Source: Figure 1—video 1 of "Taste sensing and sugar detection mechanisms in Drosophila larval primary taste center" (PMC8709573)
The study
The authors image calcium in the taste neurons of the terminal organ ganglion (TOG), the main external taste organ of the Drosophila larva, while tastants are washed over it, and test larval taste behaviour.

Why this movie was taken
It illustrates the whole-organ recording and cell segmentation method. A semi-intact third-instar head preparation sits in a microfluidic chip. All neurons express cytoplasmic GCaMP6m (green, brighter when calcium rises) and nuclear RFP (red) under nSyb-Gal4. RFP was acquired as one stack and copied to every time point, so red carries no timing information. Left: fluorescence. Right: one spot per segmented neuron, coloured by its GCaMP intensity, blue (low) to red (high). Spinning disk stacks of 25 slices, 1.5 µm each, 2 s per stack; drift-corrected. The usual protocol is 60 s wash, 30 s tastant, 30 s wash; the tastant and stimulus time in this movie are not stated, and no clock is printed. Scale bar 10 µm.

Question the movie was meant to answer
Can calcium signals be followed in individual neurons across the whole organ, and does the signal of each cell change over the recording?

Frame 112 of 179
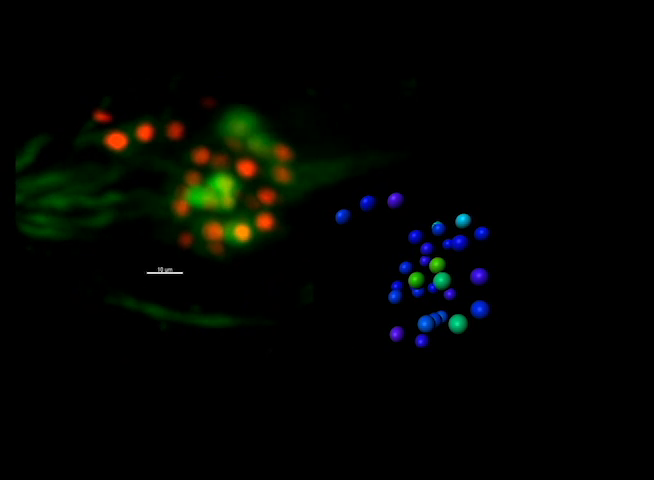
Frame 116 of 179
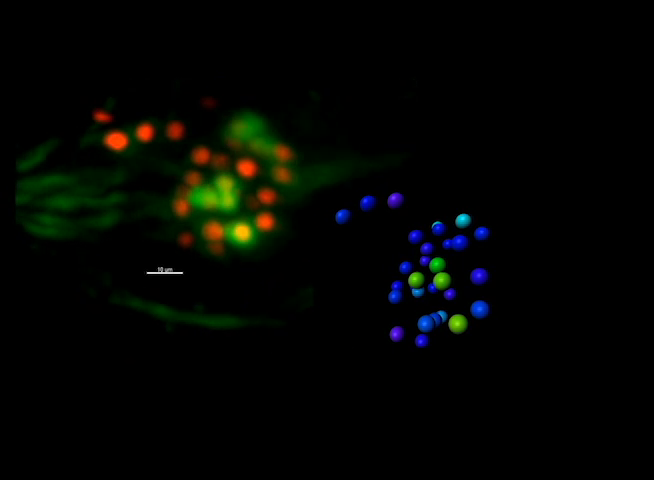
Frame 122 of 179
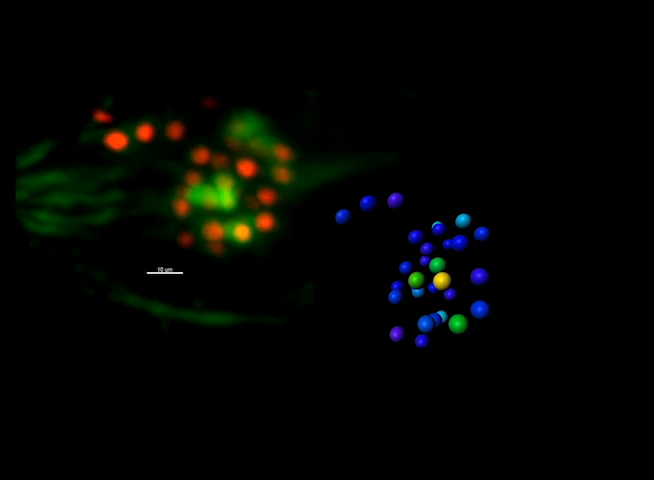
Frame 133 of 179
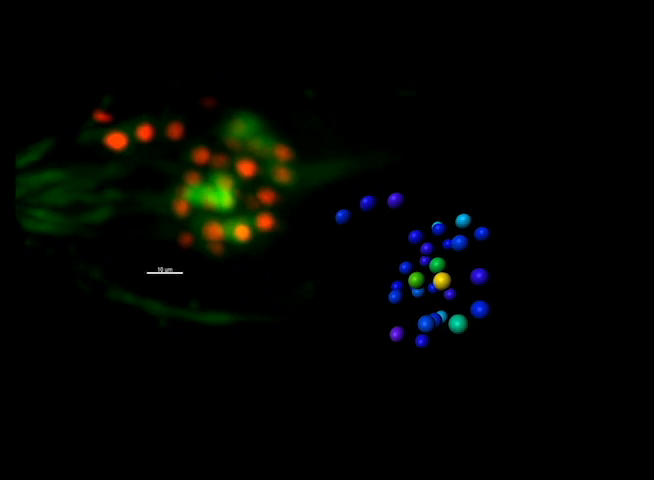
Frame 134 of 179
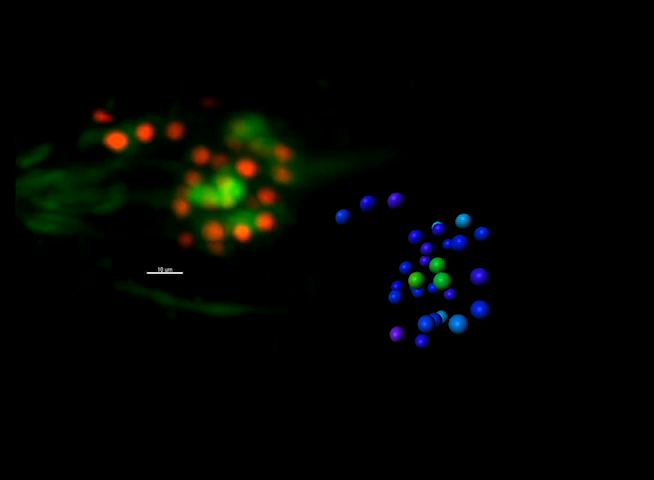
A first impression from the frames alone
A phasic responder decays while the central cell stays active. Seen: this soma brightens at 112, peaks strongly at 116, then steps down at 119, 127 and 131 at nearly the same position, while the cell beside the central pair holds a plateau. Inference: its firing adapts, or it responds to the changing front of the tastant. Two time courses under one presumed stimulus would let the organ carry onset and presence separately. Different sensor levels or clearance rates could shape the curves, but would not easily produce one early peak and one late plateau. From frame 134 displacement confounds its reading.

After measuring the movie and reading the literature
One taste cell fades while another persists
During one taste pulse in one fly larva's taste organ, one nerve cell brightened and faded before the pulse was due to end while a second stayed bright past it; the paper already plots what is very probably this same pair, for citric acid.

No other movie of this paper exists, so repeats, pulse length, concentration and delivery cannot be tested. What follows rests on one pulse in one larval taste organ and two cells, and it concerns time course, not mechanism.

In that organ one cell answers briefly and another for longer. The movie holds 60 distinct images, the number in one 2 s recording with 60 s wash, 30 s tastant and 30 s wash. Both cells leave baseline at frame 112 and reach half their maximum at 116. The brief cell stays above half for 4 time points and is at 8% by frame 131, before the nominal end; the late cell rises to 110% at 127 and stays above half for 11. None of 34 earlier time points exceeds 20% in either. The authors' segmented spot and four measuring regions give the brief cell the same shape.

Several measurements count against the first reader's wording. The strong peak at 116 is one time point on a frame where the preparation jolts, and the late cell also spikes there (28 and 21 points). Without it the brief cell shows a 21-28% step that then fades. The late cell rises rather than holding a plateau. The brightest central cell dims by 30-39% for most of this period. A top region also brightens, unexplained. After the stimulus the brief cell is still 7-9% up.

The source paper already plots the contrast. Figure 2A, for citric acid 100 mM, has a matching map: 26 spots fitted within 18 px, against at least 139 px shuffled. Its blue trace fits the late cell best of ten regions (r 0.94-0.97). Its red trace fits the brief cell best (0.90), but only with a 2 s lag and narrowly ahead of two other regions. Both traces have a notch at the end of the bar, as expected from the displacement at frame 134. Larger amplitudes, a seemingly shorter trace and four loosely fitted spots argue for caution, so the same recording is very probable, not proven. In Figure 3-figure supplement 1A, citric acid traces within one organ include peaked, flat, late and negative forms. The text reports distinct temporal dynamics without naming this contrast.

The cause of the fade is open: adaptation, desensitisation, calcium clearance, acid acting on the sensor, or delivery. The shared onset speaks weakly against delivery. Separate coding of onset and presence is untested, and the late cell outlasting the pulse counts mildly against it. Only the label and the measured durations are additions.

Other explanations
1. Motion or focus shift. For: jitter at 116 with +28 points in the brief cell and +21 in the late cell; manual realignment in Methods. Against: 20-28% at 112 and 119-127 with stable position. About 60% that it adds to the 116 spike; about 10% for the whole brief response.
2. Uneven or changing tastant front. For: delay of about 14 s, no dye. Against: same onset and half-rise in both cells. About 15% as main cause; untested.
3. Calcium clearance, sensor level or acid effect on GCaMP. Not separable with one pulse; 25%, untested. The shared rise does not exclude it.
4. Spike adaptation or receptor desensitisation. Fits the fall during the pulse; about 40%, untested.
5. Light spill. Against: the central cell falls while this cell rises; low214 and r266 stay within 10% at 112-131. Below 5%.
6. Spontaneous event. 0 of 34 earlier points above 20%. About 5%.
7. Onset versus presence coding. Untested; the late cell outlasts the nominal pulse, which speaks mildly against a clean presence signal.

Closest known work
Nearest opened: PMC8709573, the source (12 and figures). Same tastant, reporter and very probably the same recording; Fig. 2A plots the contrast. Left as new: only the label brief/sustained and the durations (4 versus 11 points above half-maximum).
PMC4753250 (passages opened): single larval taste neurons; citric acid 100 mM is in its tastant list. Keyword search returned no passage on transient versus sustained responses; figures not seen.
PMC11781724 (passages opened): multisensory larval taste neurons; no phasic/tonic passage found by keyword.
PMC3571953 (not opened): adult sweet neurons with distinct response profiles; other stage and tastant.
Reiter 2015 (cited by the source) and adult ON/OFF bitter-neuron work were not retrieved. Adaptation in insect taste neurons is established knowledge, not tested here.

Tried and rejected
Motion as sole cause (4 of 4 regions keep the shape), but not rejected for the 116 spike. Saturation and red change. Repeated frames: regular holds of 60 points. Spill. Organ-wide brightening: 20 of 26 other spots moved 3 units or less at 112-116. Chance match to Fig. 2A: shuffle test, with no second organ as control. Regional phase correlation is affected by intensity changes and was used only to flag jitter.

